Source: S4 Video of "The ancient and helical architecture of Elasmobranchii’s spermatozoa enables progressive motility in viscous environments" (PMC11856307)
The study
The authors film live sperm of three Elasmobranchii species, the freshwater ray Potamotrygon motoro, the skate Raja asterias and the shark Scyliorhinus canicula, in artificial seminal fluid. They change the fluid's viscosity with methylcellulose (MC): 0% is low viscosity, 0.75% or more is high. These sperm have a long helical head, a midpiece and a flagellum.

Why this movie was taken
It documents how the sperm head and swimming path behave in fluids of different viscosity. It is a compilation of lettered clips with title text, shown after an opening title card; the last, f, is shark sperm in an open drop with 1% MC. The labels on each clip should be used for species and MC level. Phase-contrast microscopy, greyscale, no fluorescent marker, x20 or x100 objective, recorded at 193 or 2000 frames per second at 22–24 °C. Playback speed and scale of each clip are not stated.

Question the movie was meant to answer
Do these sperm change swimming direction, and what do the head and flagellum do when they swim in fluids of different viscosity?

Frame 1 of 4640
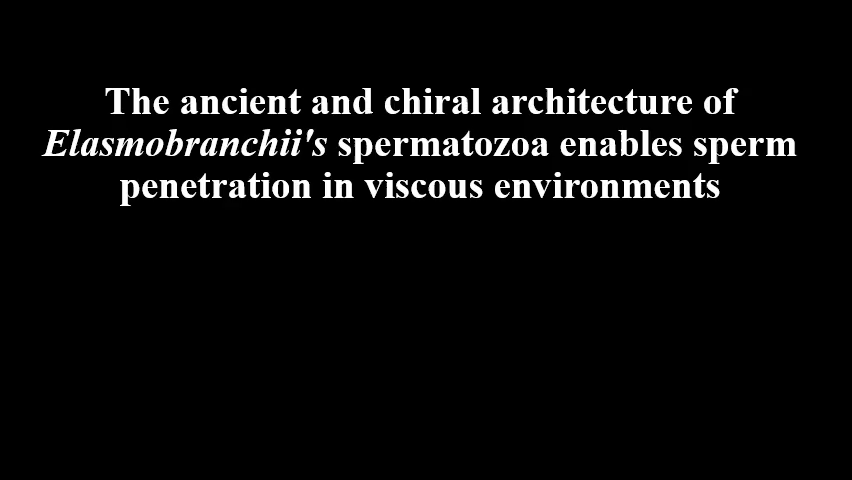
The system is the internally fertilising sperm of a ray, a skate and a shark, cells that must swim through the viscous fluids of the female tract to reach the egg. Each carries its condensed nucleus in a long helical head tipped by an acrosome. Behind it, the midpiece houses mitochondria, and the flagellum beats when dynein motors slide the axoneme's microtubules against one another; in elasmobranchs, other work describes stiff longitudinal columns running alongside the axoneme. At this scale viscosity dominates and inertia is negligible, so a sperm advances only while its flagellum works against the fluid. As the beating flagellum rolls the cell, a helical head could turn like a corkscrew and add thrust, probably more effectively where the medium resists slipping.

Methylcellulose tests this by thickening the seminal fluid. Its long polymers may also make the fluid elastic, so not every change need come from viscosity alone. The questions are whether the head stays rigid or bends, how the flagellar wave changes, and whether a sperm can steer or reverse.

No sperm is visible yet: the opening card only states the authors' conclusion, that chiral architecture enables penetration of viscous media, so the cells' motile state is still unknown.

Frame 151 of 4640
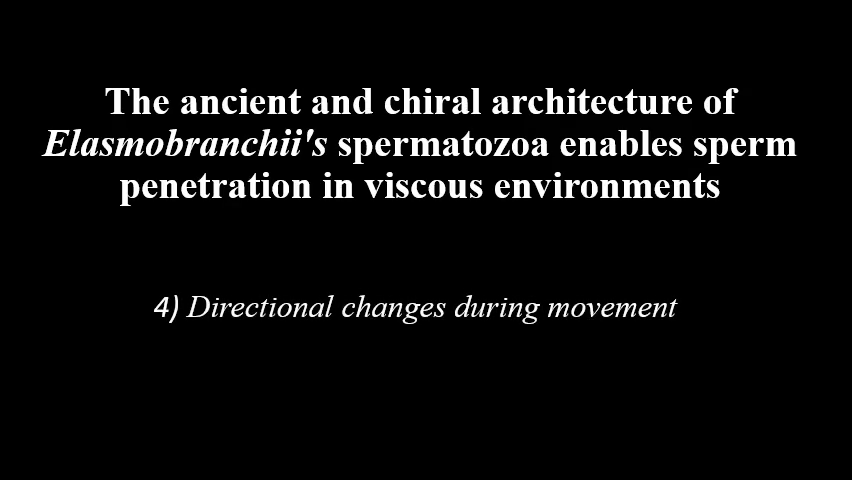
No sperm has appeared yet, so the cells' behaviour is still unknown; the card only adds the subtitle "Directional changes during movement", which makes steering the thing to test in the coming clips.

With negligible inertia, a sperm cannot coast through a turn: its heading changes only while forces on its body are unbalanced. Three sources are plausible here. The flagellum could beat asymmetrically, which in many other sperm is set by calcium acting on the axoneme's dyneins. The long head or midpiece could bend, pointing the front of the cell along a new line. Or a wall, neighbour or drop edge could deflect the cell passively. A true reversal would be different, probably requiring the flagellar wave to travel the opposite way or the cell's rotation to change sense. Watching whether head bending precedes or follows the change of path should help separate these.

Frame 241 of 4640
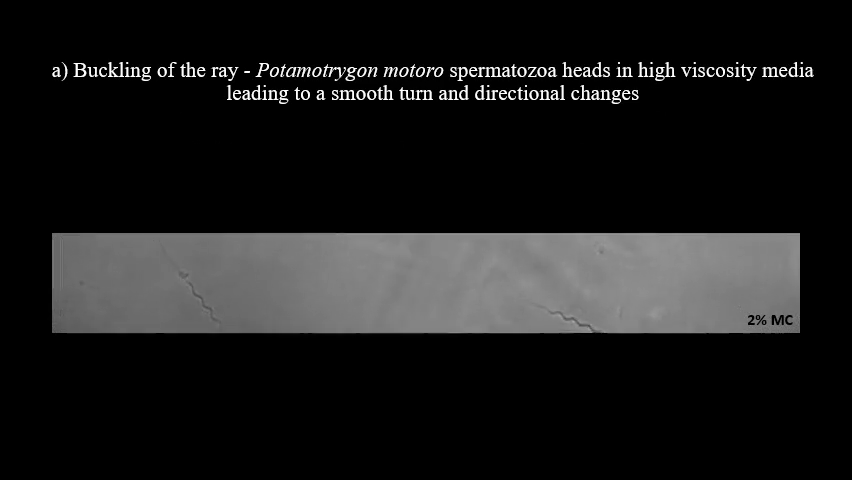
Ray sperm are driving through thick medium (2% MC) head first, still on straight courses. The two cells creep in roughly opposite directions along their own axes, so they are probably swimming rather than drifting in a shared flow. In each, a zigzag section with a tapering tip leads, best read as the helical head seen in projection. One cell has a small swelling where the head ends, probably the midpiece or a cytoplasmic remnant, with a faint thread behind it, probably the flagellum.

Each cell moves nearly along its own line, as expected if the head threads through like a corkscrew, though its rotation cannot be resolved here.

The caption attributes turning to buckling, but neither head has folded yet. The likely mechanics are that flagellar thrust from behind compresses a slender head against drag in front. Thicker fluid raises that load, and beyond a threshold the head would bow sideways and redirect the cell.

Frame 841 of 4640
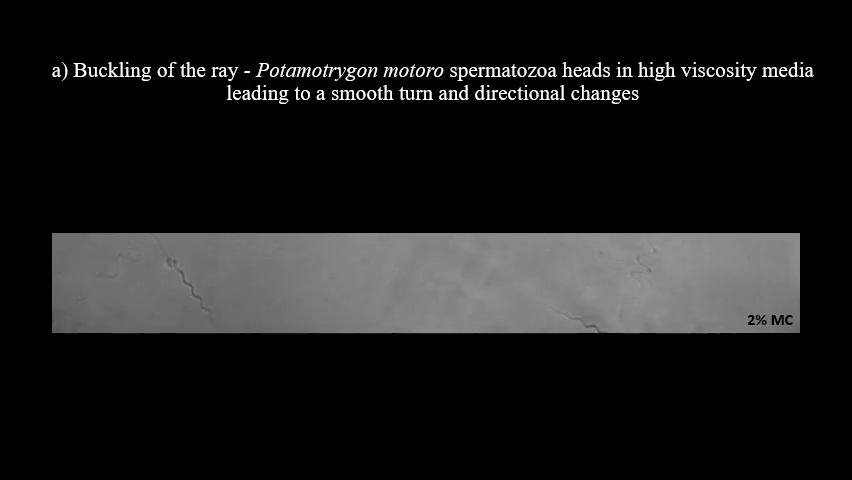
Ray sperm are now changing course in 2% MC, but by slow, shallow reorientation rather than by folding. A faster cell comes up on a slower one, its oblique course flattening and then passing to a new slant, about 35 degrees of turn in all, as its head bows only slightly. The two heads then settle side by side, nearly parallel, and advance together, later tilting onto a new line and meeting a third cell. The slight bow fits head flexion helping to steer, but contact and shared flow could align two long helices too, so this turn is not clean evidence for buckling.

In the faster cell, the swollen head base runs into a straight thin thread and then a tightly hooked flagellum. The swelling is probably the midpiece, which in this species lies between helical head and flagellum (PMC12856132), so the thread is probably the first stretch of the flagellum, still unbent. Tight bends farther back are expected when viscous drag shortens the flagellar wave.

The last frame nearly repeats the opening arrangement, so the clip has probably restarted; the cells did not swim back.

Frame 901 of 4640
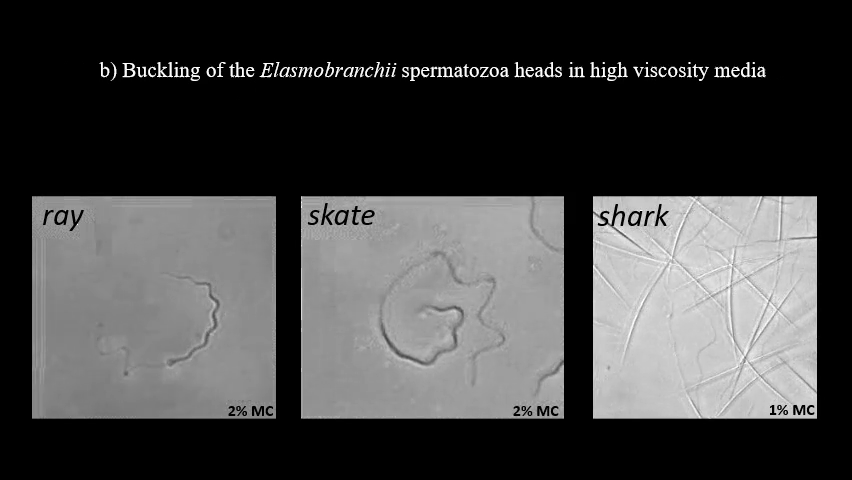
Elasmobranch sperm heads are now clearly flexible: they bend over most of their length while keeping their small helical turns. The ray head, in 2% MC, is already arched into a half-circle. Its tip creeps onward around the curve as its base follows, so the bend is setting a turning path. Behind it, a thin stretch of flagellum leads to a region that draws into tighter bends.

The skate head, also in 2% MC, is curled further, and it slides tip first around its own coil while the flagellum holds large, sharp bends. Compression between thrust and frontal drag would explain both shapes. Because the bends were present at the clip's start, though, buckling itself was not captured, and built-in curvature remains possible.

Shark heads, in 1% MC, bow more gently as they slide lengthwise through a crowd; one nearly straight head gains an arc as it advances. Neighbours could deflect them, and the lower MC prevents a fair comparison of stiffness.

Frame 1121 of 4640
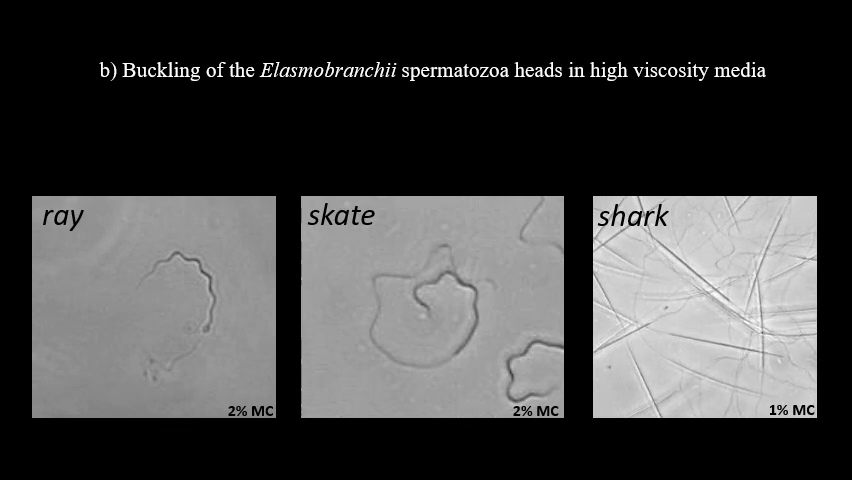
The ray and skate sperm are turning through 2% MC with bent heads, so flexion now accompanies a sustained change of heading. In the ray, the tip swings inward and the bend becomes concentrated in the front half while the rear half straightens. A purely built-in arc should not redistribute like this, although rolling of a curved cell out of the focal plane could mimic it. The swollen head base climbs around the curve, trailing its thread and tightly folded flagellum. Probably thrust from behind meets enough drag in front to flex the head elastically.

The skate's coiled head keeps travelling tip first around its loop and the thinner rear of the cell follows, so the spiral revolves without visibly tightening. A second skate head enters strongly hooked, showing that this is not one odd cell.

Shark heads in 1% MC keep sliding, straight or gently bowed, among neighbours. No head passes from straight to folded in the ray or main skate cell, so the onset of buckling remains unseen.

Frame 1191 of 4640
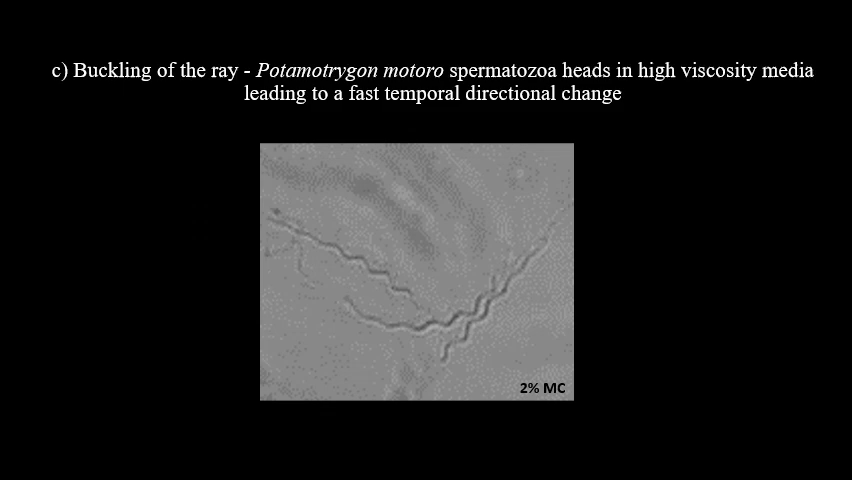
Ray sperm at 2% MC now show straight and flexed heads side by side, so thick fluid alone does not bend every head. In the new clip, one helical head bows through a broad arc while keeping its small turns, and part of it lies against a straighter neighbour. A third head approaches nearly straight, with a hooked thread near one end, probably its flagellum. Bending may therefore depend on each cell's thrust, its rotation or contact with a neighbour. The caption promises a fast directional change, but this single view shows no turn yet; a bend that forms and then relaxes would favour elastic buckling over fixed curvature.

Before the switch, the ray and skate images were unchanged, a held final frame rather than arrested motility. The shark clip had returned to its opening arrangement. One head there looks sharply bent near its middle, but a fine tip runs straight on past the corner, so two heads probably overlap; shark heads have still shown only gentle bowing.

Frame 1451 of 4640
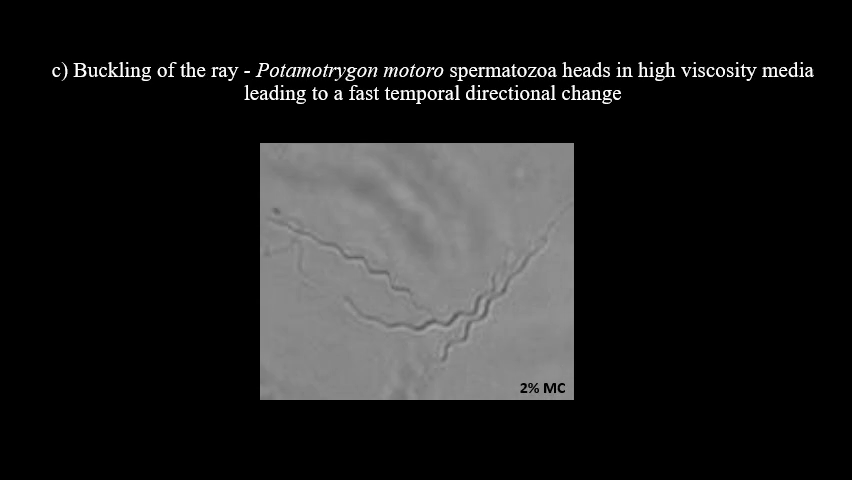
Ray sperm in 2% MC now show a nearly straight head becoming bent as the cell turns, the onset missing from earlier clips. The straighter cell slides head first until its front crosses the rear of a departing neighbour. Its front half then swings round and the rest follows the arc, turning the heading by more than a right angle. It trails the originally bowed cell, and both leave side by side with their visible rear parts straight again.

A bend that forms and then relaxes argues against fixed curvature and fits an elastic head loaded between thrust and viscous drag. The crossing neighbour may have triggered the bend or deflected the tip, so drag-driven buckling alone is not proven. A fourth head passes through nearly straight.

Behind each head base, the first stretch of flagellum is often nearly straight while the rest hooks sharply, so bends are tightest away from the head. Probably drag in the thick medium holds those outer bends in place as the head pulls ahead. The last frame is the clip restarting, not cells returning.

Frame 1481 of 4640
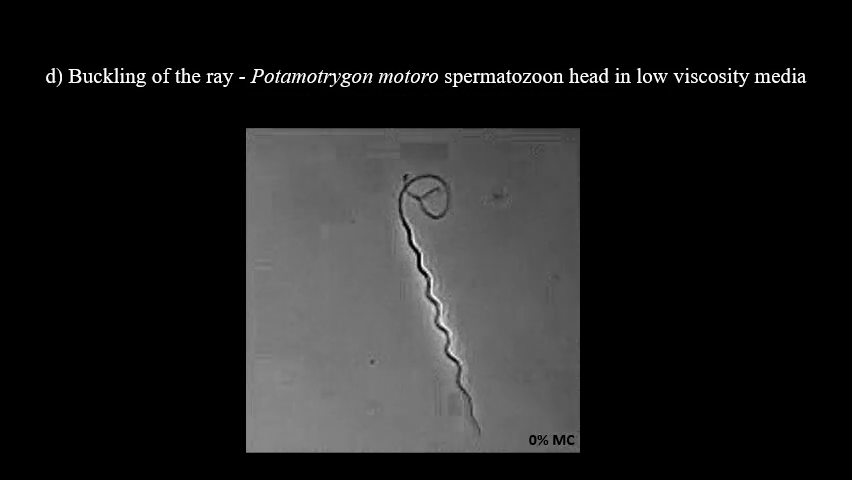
A single ray sperm in fluid without MC now tests whether head bending needs thick medium or a neighbour's contact. Its head is nearly straight, its helical turns thinning toward a fine end that is probably the acrosomal tip. The caption announces buckling, but this first view shows neither bending nor swimming yet.

The strong curvature is instead at the other end, where the helix gives way to a smooth filament that loops back on itself and ends in a sharp angle, unless strands merely cross there in projection. This is probably the flagellum, perhaps with the midpiece at its start. Compared with the sharply hooked but trailing flagella seen in 2% MC, its loop lies close behind the head, as expected if thin fluid does little to hold the outer flagellum back.

Thin fluid should put little drag on the head, so bending here would weaken high viscosity as a requirement. It could still arise from strong flagellar forces, or from a tip stuck to the glass, which would let thrust compress the head.

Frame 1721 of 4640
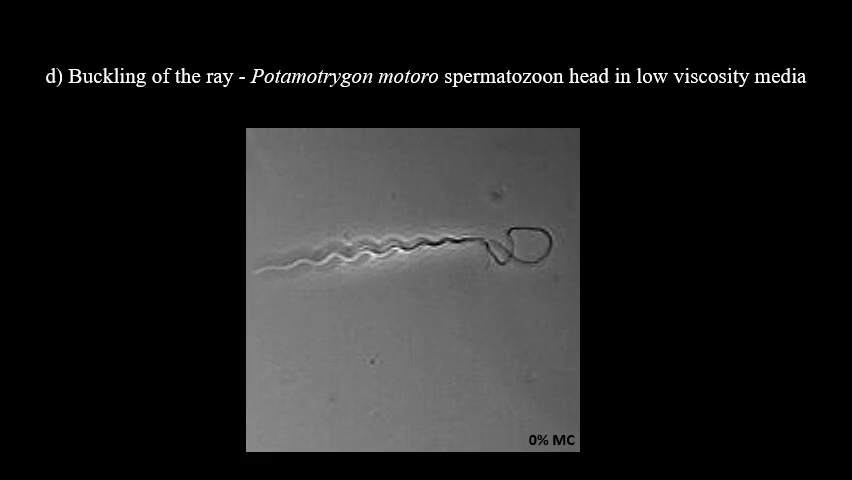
The isolated ray sperm bends its head into an arch without MC, and its own flagellum appears to do it. The head first stays almost straight while the flagellum doubles back, then winds along the head until its end passes the head tip. The loop at the opposite end begins in flagellum alone, then takes in the head base, and finally the helical part of the head. The head opens into an arch of well over half a circle, with the flagellum closing it between base and tip like a bowstring. Once the flagellum comes free, the head straightens, rotated by more than a right angle, while the cell hardly advances.

This recovery fits an elastic head. Probably the wound flagellum draws the two ends of the head together until it buckles, so neither thick fluid nor a neighbour is needed, although no force is measured. Thin fluid may simply let the flagellum whip forward over the head, making this entanglement rather than steering.

The moving tip weakens my idea that it was stuck to the glass. Blurring toward the tip suggests the cell also tilts out of focus.

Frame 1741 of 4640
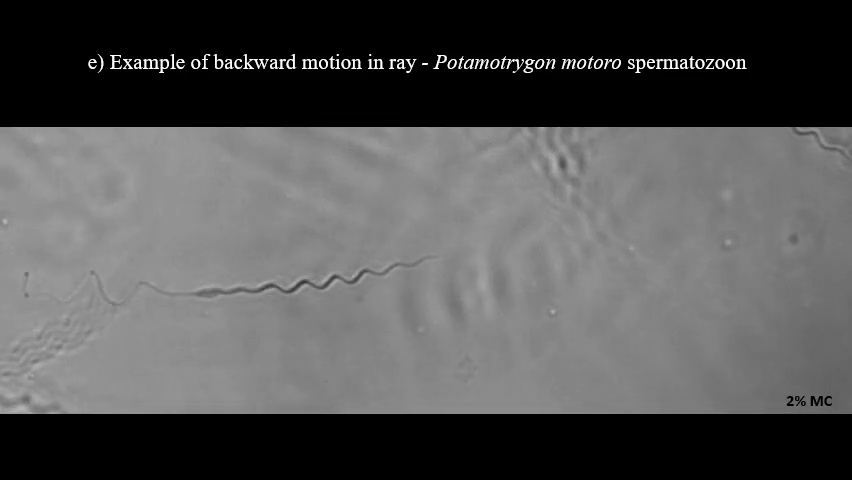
The ray sperm introduced as an example of backward motion is still swimming forward in 2% MC: its whole head, nearly straight, slides tip first while nearby specks stay put, so drift cannot explain the advance. The flagellum is beating throughout. Its nearest bend becomes two, larger and sharper, while the bends farther back hold almost the same place in the fluid as the cell pulls ahead. That fits waves travelling from base to tip with little slip, the flagellum gripping the thick medium, although so few views cannot fix wave direction. Each tight bend is probably local dynein-driven sliding opposed by high drag.

This gives the baseline for testing reversal. If the base comes to lead with the head still straight, buckling cannot be the cause, and a tip-to-base wave or a switch in rotation sense becomes likelier. An elastic recoil of the polymer should give only a brief backward step.

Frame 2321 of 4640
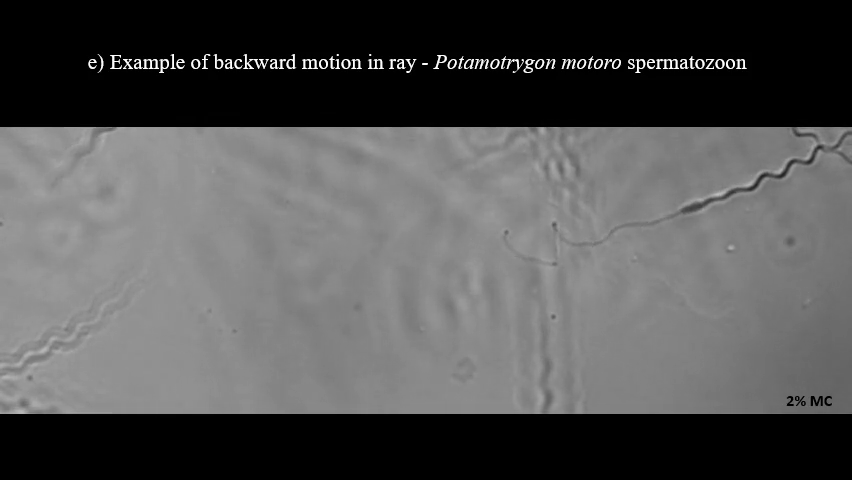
The ray sperm reverses without folding its head. After advancing about one head length, it backs up about two-thirds of a head length, moves forward less than half, pauses, backs up a similar distance again, then swims away forward to cross a neighbour. Each retreat runs at roughly half the forward speed. Nearby specks stay put, and another cell keeps advancing as this one retreats the second time, so neither flow nor reversed playback explains the reversals.

The head stays straight apart from a gentle bow near each turnaround, so buckling is not driving this motion. Nor does it visibly unscrew: in both retreats its helical crests move back together with its base, whereas in slower forward stretches they shift relative to the base. The head therefore seems to be pulled back without turning. Meanwhile the outer bends of the flagellum hold almost the same place as the head base backs into them and packs them into tight folds; after the first retreat the fold unrolls as the head moves forward. Probably the flagellum grips the thick fluid and hauls the head back, either by folding up or by sending waves from tip to base. Calcium could control such a switch, but wave direction is unresolved. Two large retreats make passive polymer recoil less likely as the sole cause.

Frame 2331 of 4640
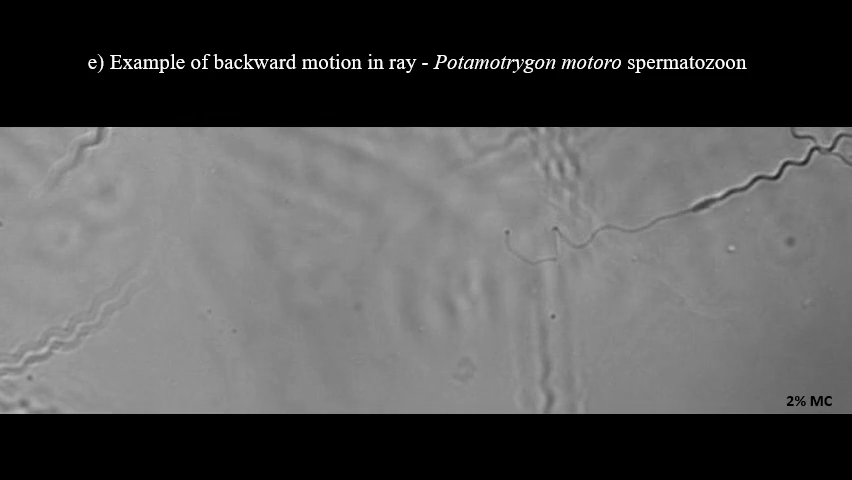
The ray sperm is still driving forward in 2% MC, with no new reversal and its head nearly straight. The swollen head base moves ahead by less than its own length while the neighbour it crosses and the nearby specks hardly shift. The head's helical crests do not keep their places along the head: seen from the base, they are displaced by about half a turn. The helix is therefore probably rotating about its axis. Most simply the crests fell back slightly as the base advanced, which would mean that the head turns at least as fast as a corkscrew that did not slip. The crests look alike, though, so two views cannot exclude a forward jump of nearly one turn, and planar bending could look similar. The corkscrew idea gains support, but neither the sense of rotation nor the slip is settled.

The part of the flagellum nearest the head, fairly straight before, takes on a new shallow wave, while the sharp bends farther back hold their places in the fluid. That again fits waves starting near the base and the thick medium resisting slip, so forward thrust has resumed after the retreats.

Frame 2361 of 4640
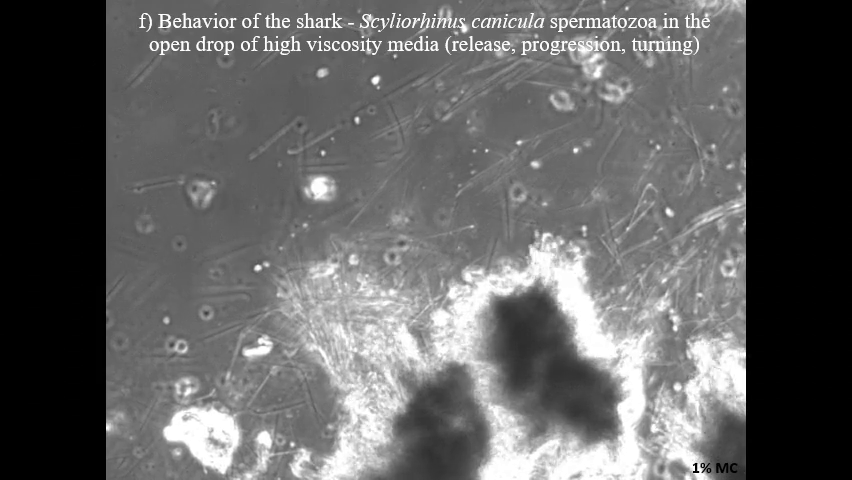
Shark sperm now appear at an earlier step, dispersal from dense masses into 1% MC, although no release has been seen yet. The masses are too thick for light to pass, and their fringes bristle with fine strands. On one side the strands fan outward side by side, suggesting packed sperm still in partial alignment. In other elasmobranchs, sperm leave the testis in aligned bundles and can stay held together by secreted matrix, so escape probably requires the matrix to loosen or the flagella to pull cells free.

Many slender, mostly straight sperm already lie in the open fluid, some parallel in groups, while a few strands look sharply angled, by bending or overlap. Round bodies among them may be other cells or shed cytoplasm.

No sperm clearly advances or turns over this brief view, which does not show they are immotile. An open drop can also flow, so true swimming should carry neighbouring sperm along different axes while the round bodies stay put.

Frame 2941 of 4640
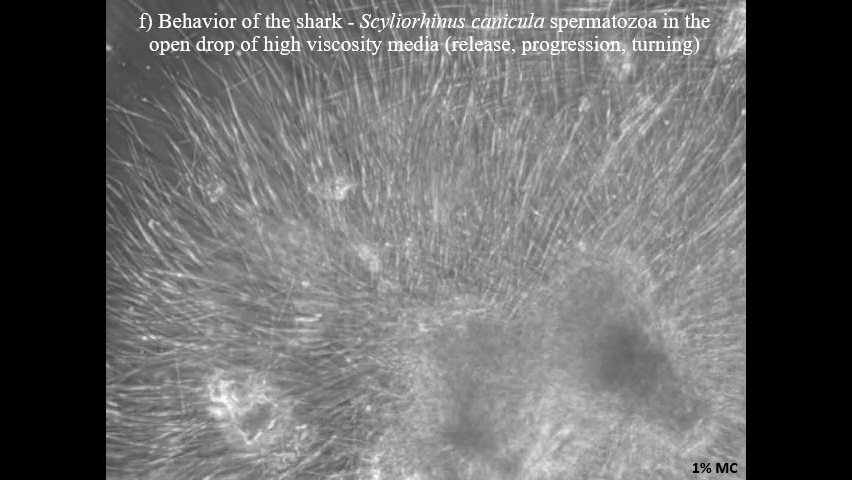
The shark sperm are now leaving their dense masses, giving the release missing from the last note. A fan beside the masses lengthens first. Soon sperm stream from the whole exposed margin, and their fans merge into one halo that fills nearly the entire field. Meanwhile the opaque cores shrink and let light through, as expected if packed cells are emptying outward. Round bodies and a large clump shift little as the front passes, so bulk flow cannot readily explain this spread; active swimming fits better.

The cells point mostly radially, side by side with neighbours. Crowding probably aligns these long, stiff-looking rods and leaves outward as the least obstructed path, so a chemical attractant is not needed. Loosening of the holding matrix may help, but swelling alone would hardly carry sperm so far in ordered files.

Most cells look straight or gently curved. Individual heads, flagella and turns cannot be followed here, so turning remains untested.

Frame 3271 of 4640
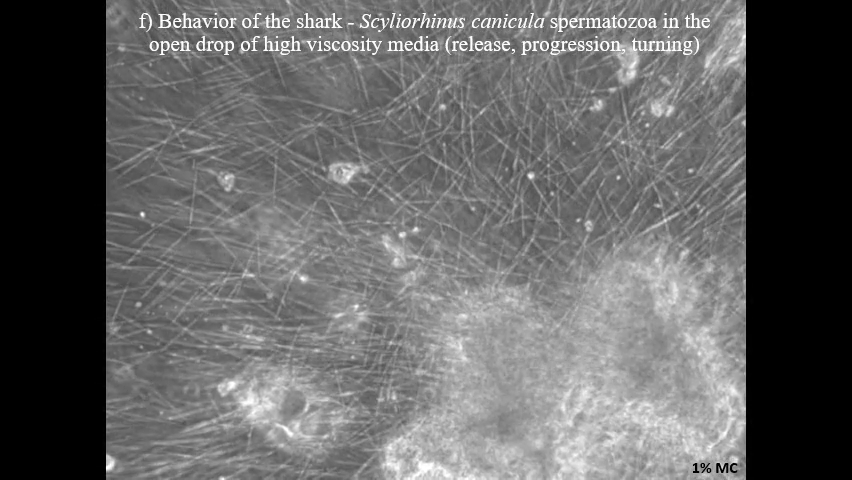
The shark sperm are passing from an ordered mass exit to dispersed, individual courses. Their radial array thins first just beyond the masses, where cells soon cross at many angles, while files farther to the side stay roughly parallel. Release is probably slowing: the dark cores keep fading, but fewer cells fill the space outside, as though departures now outnumber replacements. The pale residue that keeps its outline may be holding matrix with trapped cells.

Falling density probably explains the lost order, since long rods align when packed and point more freely with room between them. Some cells now lie across the old outward direction, which suggests that they turned, although sperm from overlapping fans or from outside the field would look similar. Round bodies and clumps shift only a little, so flow alone is an unlikely cause.

Most cells remain straight or gently bowed, so reorientation does not visibly require lasting folds. No single cell can be followed through a turn, so brief buckling remains possible.

